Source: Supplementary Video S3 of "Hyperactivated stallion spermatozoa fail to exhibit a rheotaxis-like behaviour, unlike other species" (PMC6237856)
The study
The authors examine how stallion sperm swim in still fluid and against a flow in a microfluidic channel, varying flow velocity, media viscosity and treatment with hyperactivation agonists, and compare them with human and ram sperm.

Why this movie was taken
It shows frozen-thawed stallion sperm in a static environment (a droplet, no imposed flow) after incubation with 5 mM procaine, a drug used to induce hyperactivation; the incubation described is 15 min in TALP medium. A companion video shows frozen-thawed sperm without hyperactivation as the control. Single panel, apparently phase contrast, no fluorescent marker. Static samples for motility analysis were viewed at 37 °C in a 10 µm deep chamber; whether this clip used that chamber is not stated. No clock, scale bar or labels are visible in the first and last frames; frame interval and scale are not given.

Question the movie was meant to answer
How do the tails beat and the cells move after procaine treatment when there is no flow?

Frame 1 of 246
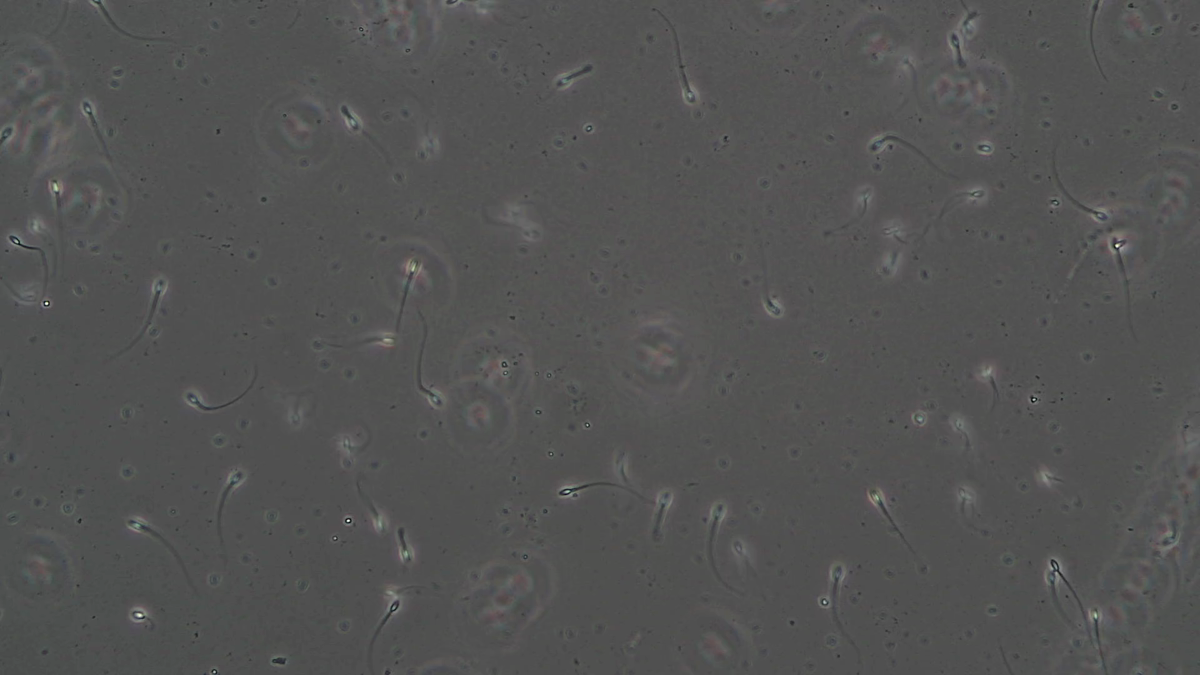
Frozen-thawed stallion sperm lie in still fluid after exposure to procaine, so any sustained swimming must come from their own tails. Each cell has a flattened head carrying the DNA, a mitochondria-rich midpiece and a long flagellum. From work on mammalian sperm generally, dynein motors burn ATP to slide the axoneme's microtubules against one another, and regulated sliding becomes a travelling bend. Low, nearly symmetrical bends drive progressive swimming; in hyperactivation, typically linked to raised flagellar calcium, deep, asymmetrical bends turn or thrash the cell. That beat is thought to help sperm detach from oviduct epithelium and penetrate the egg's coat. How procaine triggers it in stallion sperm is less settled. The movie asks what beat and path it produces without flow to orient the cells.

Heads point in various directions, as expected without imposed flow. Many flagella are straight or form a single shallow arc, while a few bend sharply just behind the head, including one near the left edge. Those bends could be hyperactivated strokes, but also fixed bends from freeze-thaw or osmotic damage. Blurred heads and partly visible tails suggest that cells occupy different depths or tilt out of the focal plane. One instant cannot show which cells are beating, or even motile.

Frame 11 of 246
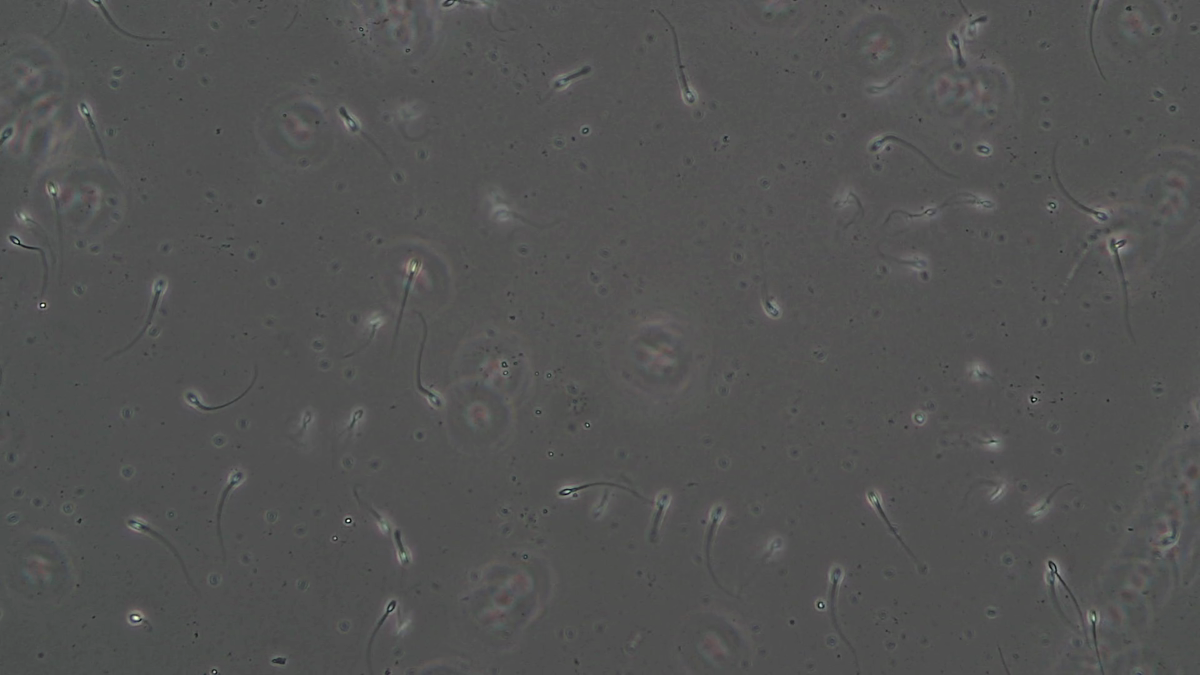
The sperm split into two groups: some flagella are actively bending, while many others hold their shape. The active cells turn and tumble close to where they started, shifting by only about a head length or two. In the cluster right of centre, one sperm's tail bends into a hook, then closes into a near ring around its head, and opens again into a long, shallow wave with the head facing a new way. Such deep bending that reopens needs working dynein motors and ATP, and it fits hyperactivation: large one-sided bends swing the head round instead of pushing it forward. Procaine probably favours this, but this clip alone cannot separate its effect from freeze-thaw.

The sharply bent sperm near the left edge keeps the same bend, so that one now looks like a fixed deformity rather than a stroke. Many of the blurred heads noted earlier belong to the active cells, which probably roll or tilt out of focus as they beat.

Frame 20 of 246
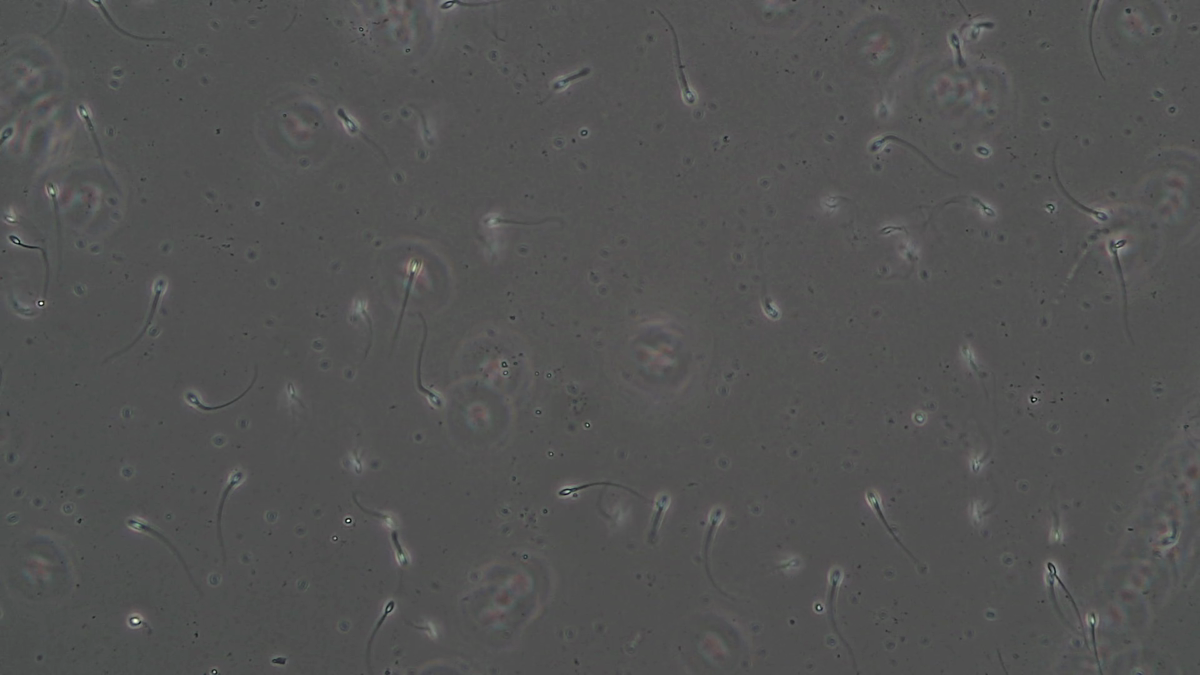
The motile sperm keep turning far more than they travel, as expected when strong, one-sided bends swing the head round instead of driving it forward. In the loose group near the right side, one cell rotates through roughly a quarter turn until its head faces the opposite side of its path, and its neighbour turns less and in the other sense. Shared drift would not do this, so each flagellum is steering its own cell. The sperm above them stays almost in place while its tail repeatedly comes into view and blurs, probably as the beat and head roll carry the flagellum through the focal plane. Two other active cells left of centre drift apart by about two head lengths.

The pair farther up overlaps and blurs together, then one head faces the other way, so contact may contribute to that turn. The straight or gently arced sperm remain still, apparently non-motile rather than caught between strokes; whether procaine or freeze-thaw stopped them is not shown here.

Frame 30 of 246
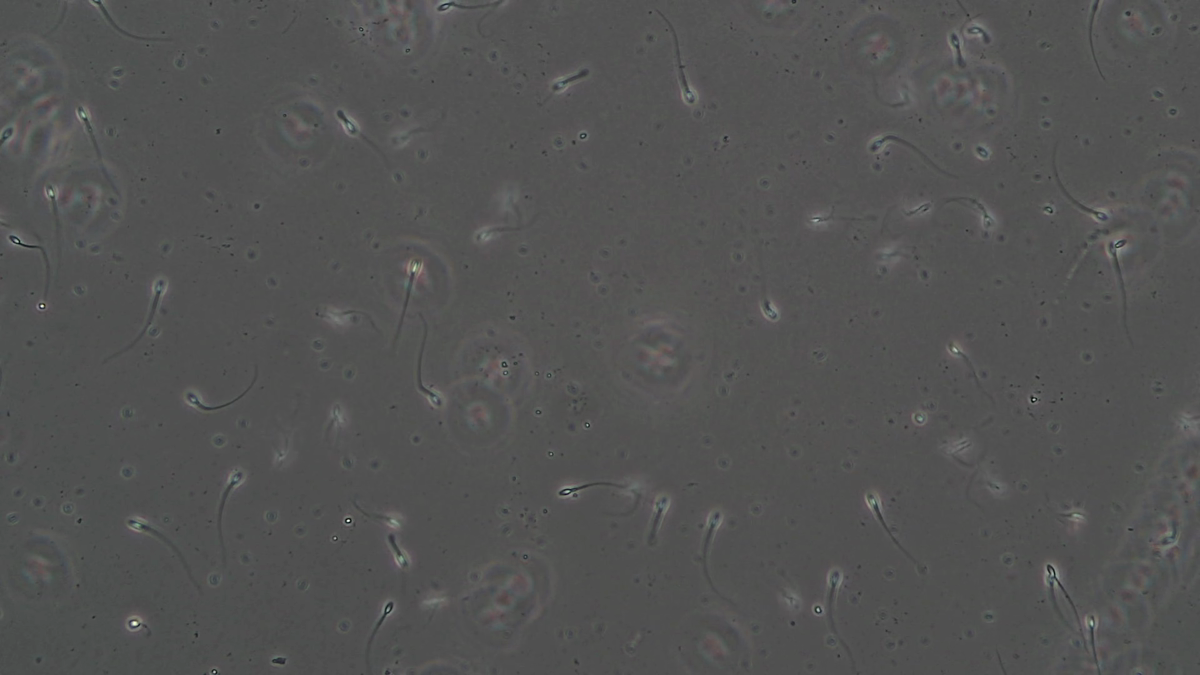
The active sperm keep spending their tail work on turning. Near the right side, the lone lower cell swings its head from roughly in line with its upward-pointing tail to nearly crosswise, while moving only about a head length. With no neighbour touching it, contact is not needed for such turns, although it may still have helped the pair discussed earlier. The sperm at the left of the upper group switches its flagellum between bent and nearly straight more than once while its head barely advances. That repetition, about every four to five frames, means its axoneme is cycling, not relaxing from a single bend, and fits a hyperactivated beat. The frame interval is not given, so this cannot be turned into beats per second.

Travel is not zero: two active cells left of centre pass in opposite directions by about two to three head lengths, which shared drift cannot explain. The two sperm in the lower right group close in, overlap and part with new headings. Each keeps turning in its own earlier sense, at about its earlier pace, through the overlap, so its own flagellum explains the new heading without any help from collision.

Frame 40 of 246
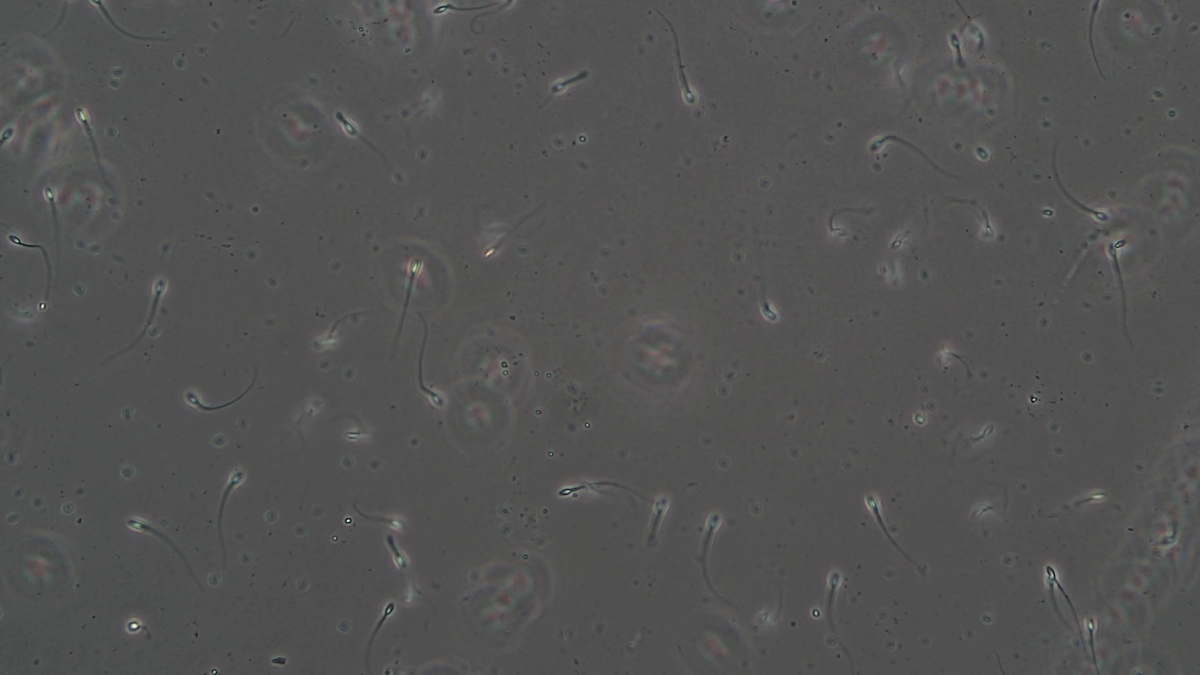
The active sperm are still spending most of their stroke on reorientation, and deep bends recur in the same cells. In the upper right group, the leftmost sperm goes from a nearly straight tail to a sharp hook just behind the head, yet moves only about a head length. The sperm below that group likewise bends its flagellum from almost straight into a tight curve with its head near the same spot. This fits dynein-driven bending biased to one side, which produces torque more than thrust.

In the lower right group, the middle sperm hooks its tail and turns its head from crosswise to downward, then further round, while the outer one turns the opposite way and advances one or two head lengths. Their opposite turns argue against residual flow.

Near the centre bottom, one sperm keeps both its head and its long arced tail still, so its axoneme appears inactive. An active neighbour just below it hooks its tail almost at a right angle and swings round toward the tip of that still tail. Beating and apparently immotile cells thus share the same fluid and the same drug, so the difference must lie in the cells themselves.

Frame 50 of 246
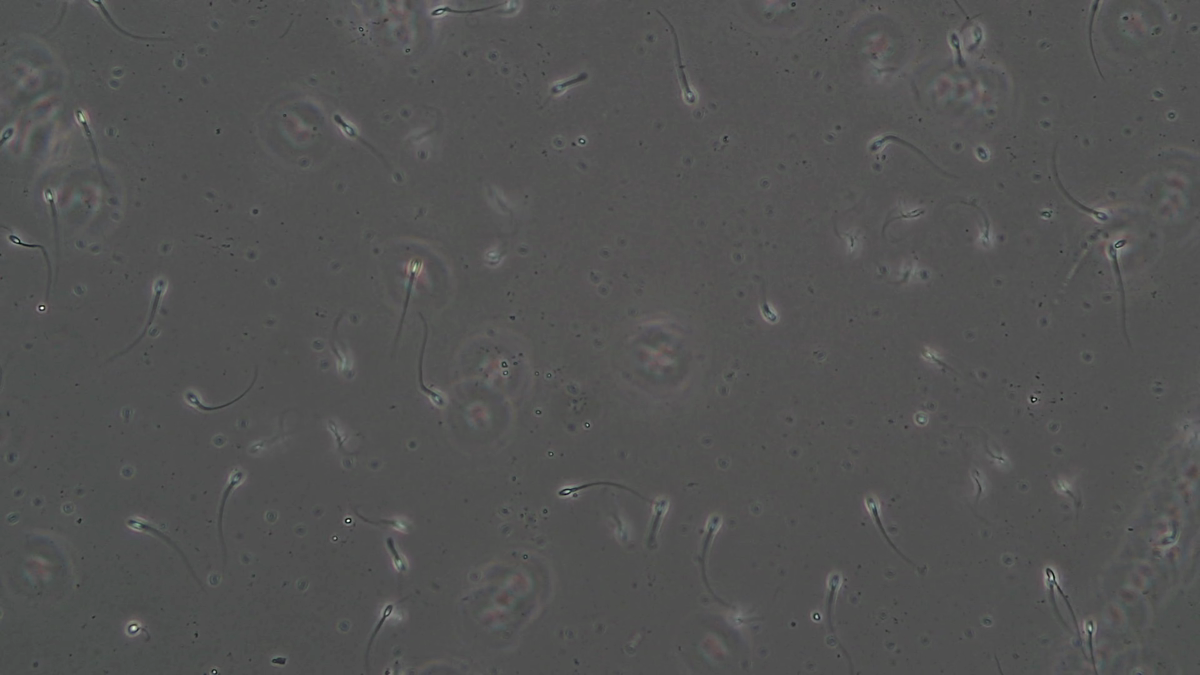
The active sperm keep converting tail work into rotation, and one now turns continuously rather than rocking. In the upper right group, the middle cell hooks its flagellum tightly, then its head swings through about half a turn in one sense, the tail trailing in a wide curve, while it moves only about a head length. A bend that stays biased to one side would produce this; a symmetrical beat would cancel much of the turning over each cycle.

Some cells still travel. In the lower right group, the middle sperm moves downward and its lower neighbour upward, closing the gap by more than half as both change heading without touching. Left of centre, one active cell travels about three head lengths, so turning does not abolish thrust.

Near the centre bottom, the active neighbour curves round until its head reaches the distal tail of the inactive sperm. That tail keeps its smooth arc, as expected of a flagellum that is not being bent from within.

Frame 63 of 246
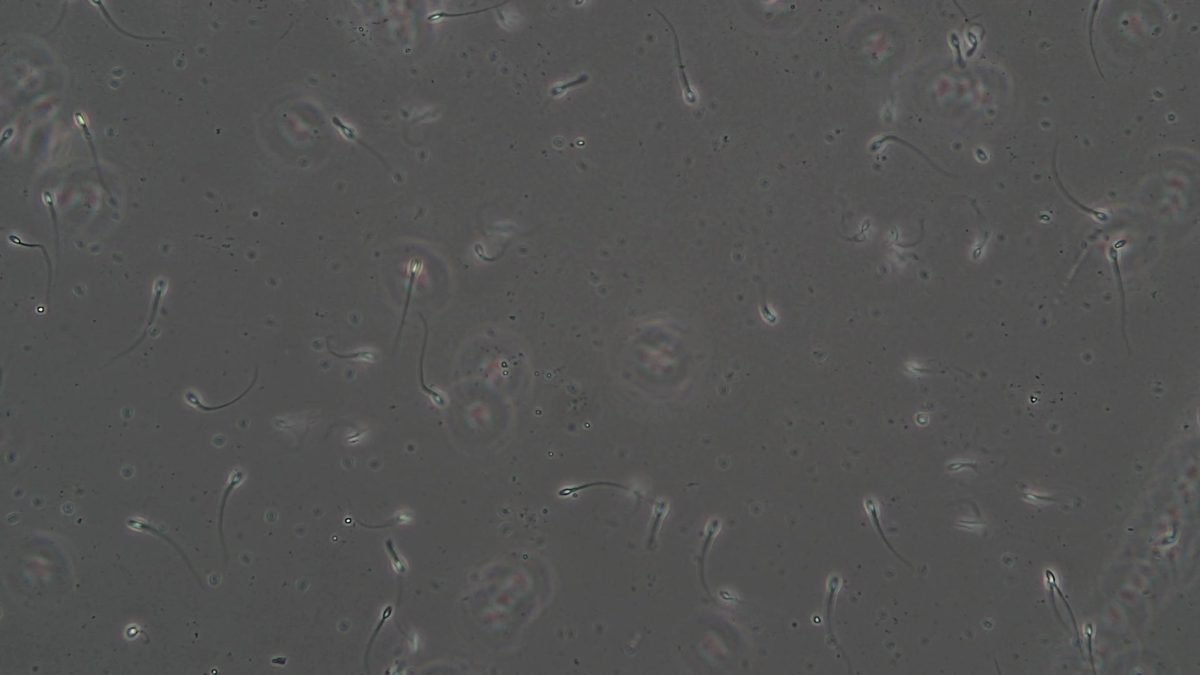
The active sperm are now crowding one another, because cells that turn locally keep re-entering their neighbours' space. In the lower right group, two cells close in, overlap almost in line, then separate by about four head lengths with their heads turned crosswise. Thrust clearly persists. Both cells keep turning clockwise, one faster than the other, before and after they overlap, so each flagellum's own asymmetry accounts for the turns without contact or shared fluid motion. In the upper right group, three cells likewise converge into a tangle. Without evidence of adhesion, converging paths are the simpler explanation.

The lone sperm between these groups behaves differently. It advances steadily by about two head lengths, tail trailing, while its heading rotates only slightly. Its left and right bends probably almost cancel over each cycle, leaving mostly thrust, so its beat is much less one-sided than its neighbours'.

Near the centre bottom, the motile neighbour now crosses the distal tail of the inactive sperm, whose arc does not change.

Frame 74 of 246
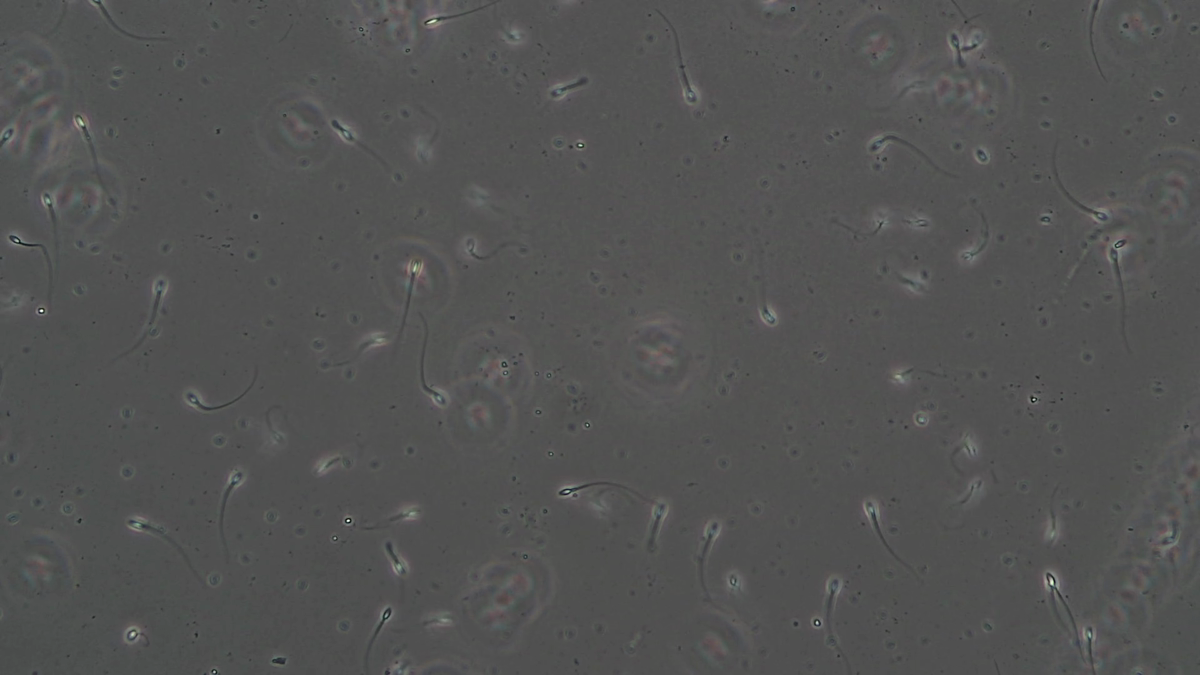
The active sperm turn in both rocking and sustained fashion, each with its own sense. In the lower right group, the outer sperm swings gradually through about a quarter turn, from crosswise to head-down, and advances two or three head lengths with its tail trailing. Its lower inner neighbour seems to turn the other way and less evenly: its head points down, flips quickly to face up, then keeps rotating. The quick phase probably marks a deep, one-sided bend, although the blurred head leaves the path of that flip uncertain.

The lone sperm still moves slowly forward, by one to two head lengths, as its tail changes curvature with little change of heading. Its bends may cancel better over each cycle, so this drug-treated population is not beating uniformly.

The upper right tangle has loosened into distinct cells, which supports converging paths over lasting adhesion. Near the centre bottom, the active neighbour moves on into the concave side of the inactive sperm's tail, leaving the distal arc exposed and unchanged. The neighbour's own path bends steadily clockwise, so it too is swimming in a loop.

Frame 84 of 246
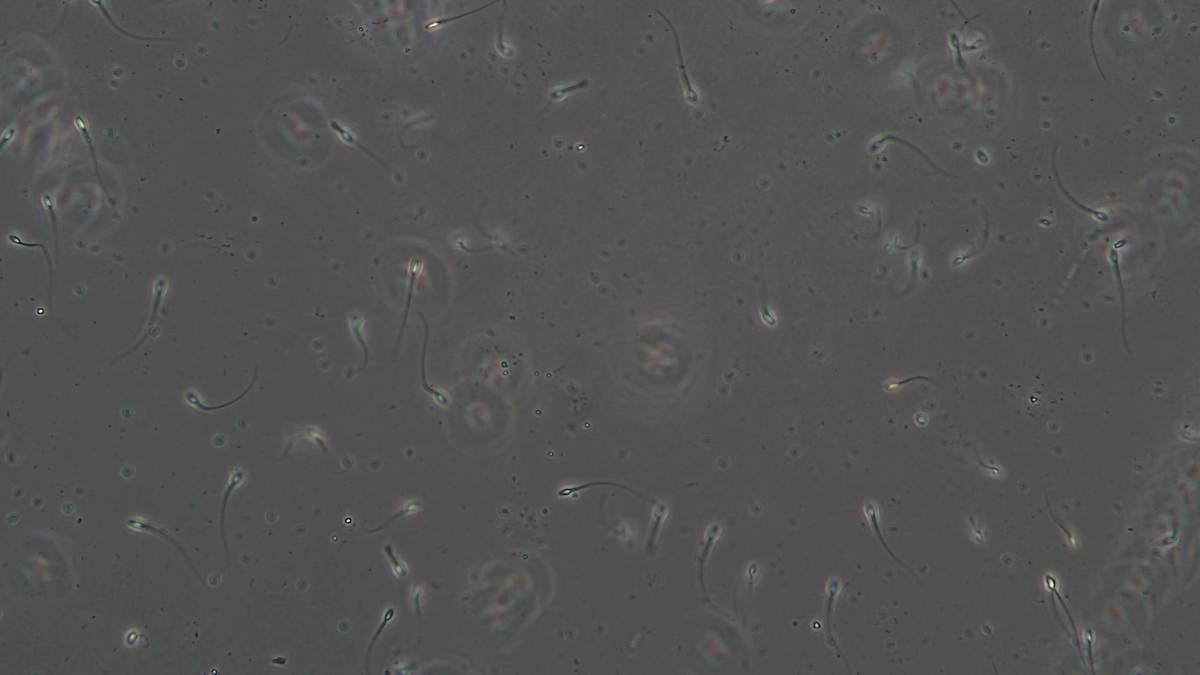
The active sperm keep turning close to where they are, and the pace of turning differs between cells. Left of centre, the motile sperm beside the two motionless long-tailed cells rotates gradually through nearly a quarter turn while its head shifts only about a head length. Its flagellum probably adds small turns in the same sense over successive beats. In the lower right group, by contrast, the lower inner sperm goes from head-up to head-down and descends two to three head lengths, so strong reorientation and thrust can coexist.

Two pairs left of centre converge until their cells overlap, as the upper right group did earlier. Motionless neighbours hold their positions, so the active cells brought themselves together.

Toward the lower left, just below one of those pairs, another sperm advances only about half a head length while its tail flexes slightly and its head tilts from nearly crosswise toward head-up, with no neighbour over it. It is beating, but weakly. Because the head itself moves and turns, it need not be tethered.

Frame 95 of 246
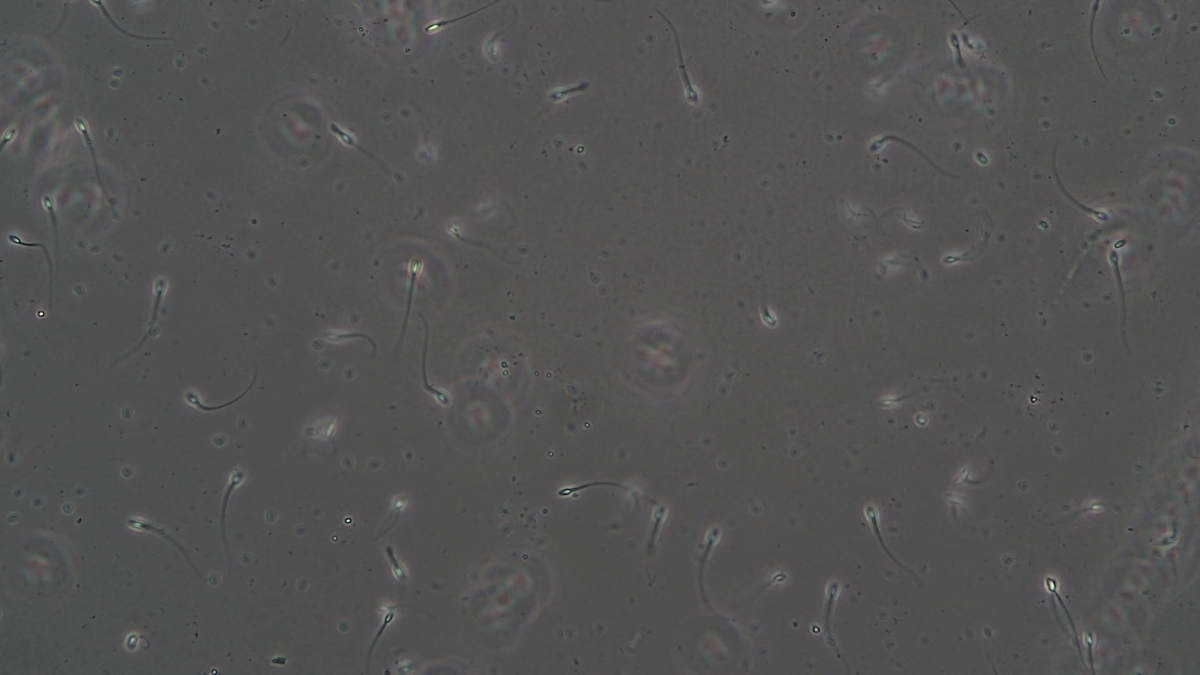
The active sperm combine a quick beat wobble with a slower net turn. In the lower right group, the outer sperm's head swings back and forth about every four frames, yet its heading shifts by nearly a quarter turn, from head-down to crosswise, over about two head lengths. That suggests bends in both directions with one side stronger, so each cycle leaves a small remainder of rotation. The lower inner sperm turns the opposite way, from head-down through crosswise toward head-up, and closes on its neighbour. Opposite senses need not mean different beats: in mouse sperm that do not roll, which flat face is presented sets whether the cell circles one way or the other [PMC4354980]. The faces cannot be identified here.

The lone sperm keeps advancing slowly, by about one head length, as its tail alternates between a short arc and an extended line without much change of heading. Left of centre, one overlapped pair has separated, again arguing against firm adhesion, while the sperm beside the two motionless long-tailed cells turns roughly another quarter.

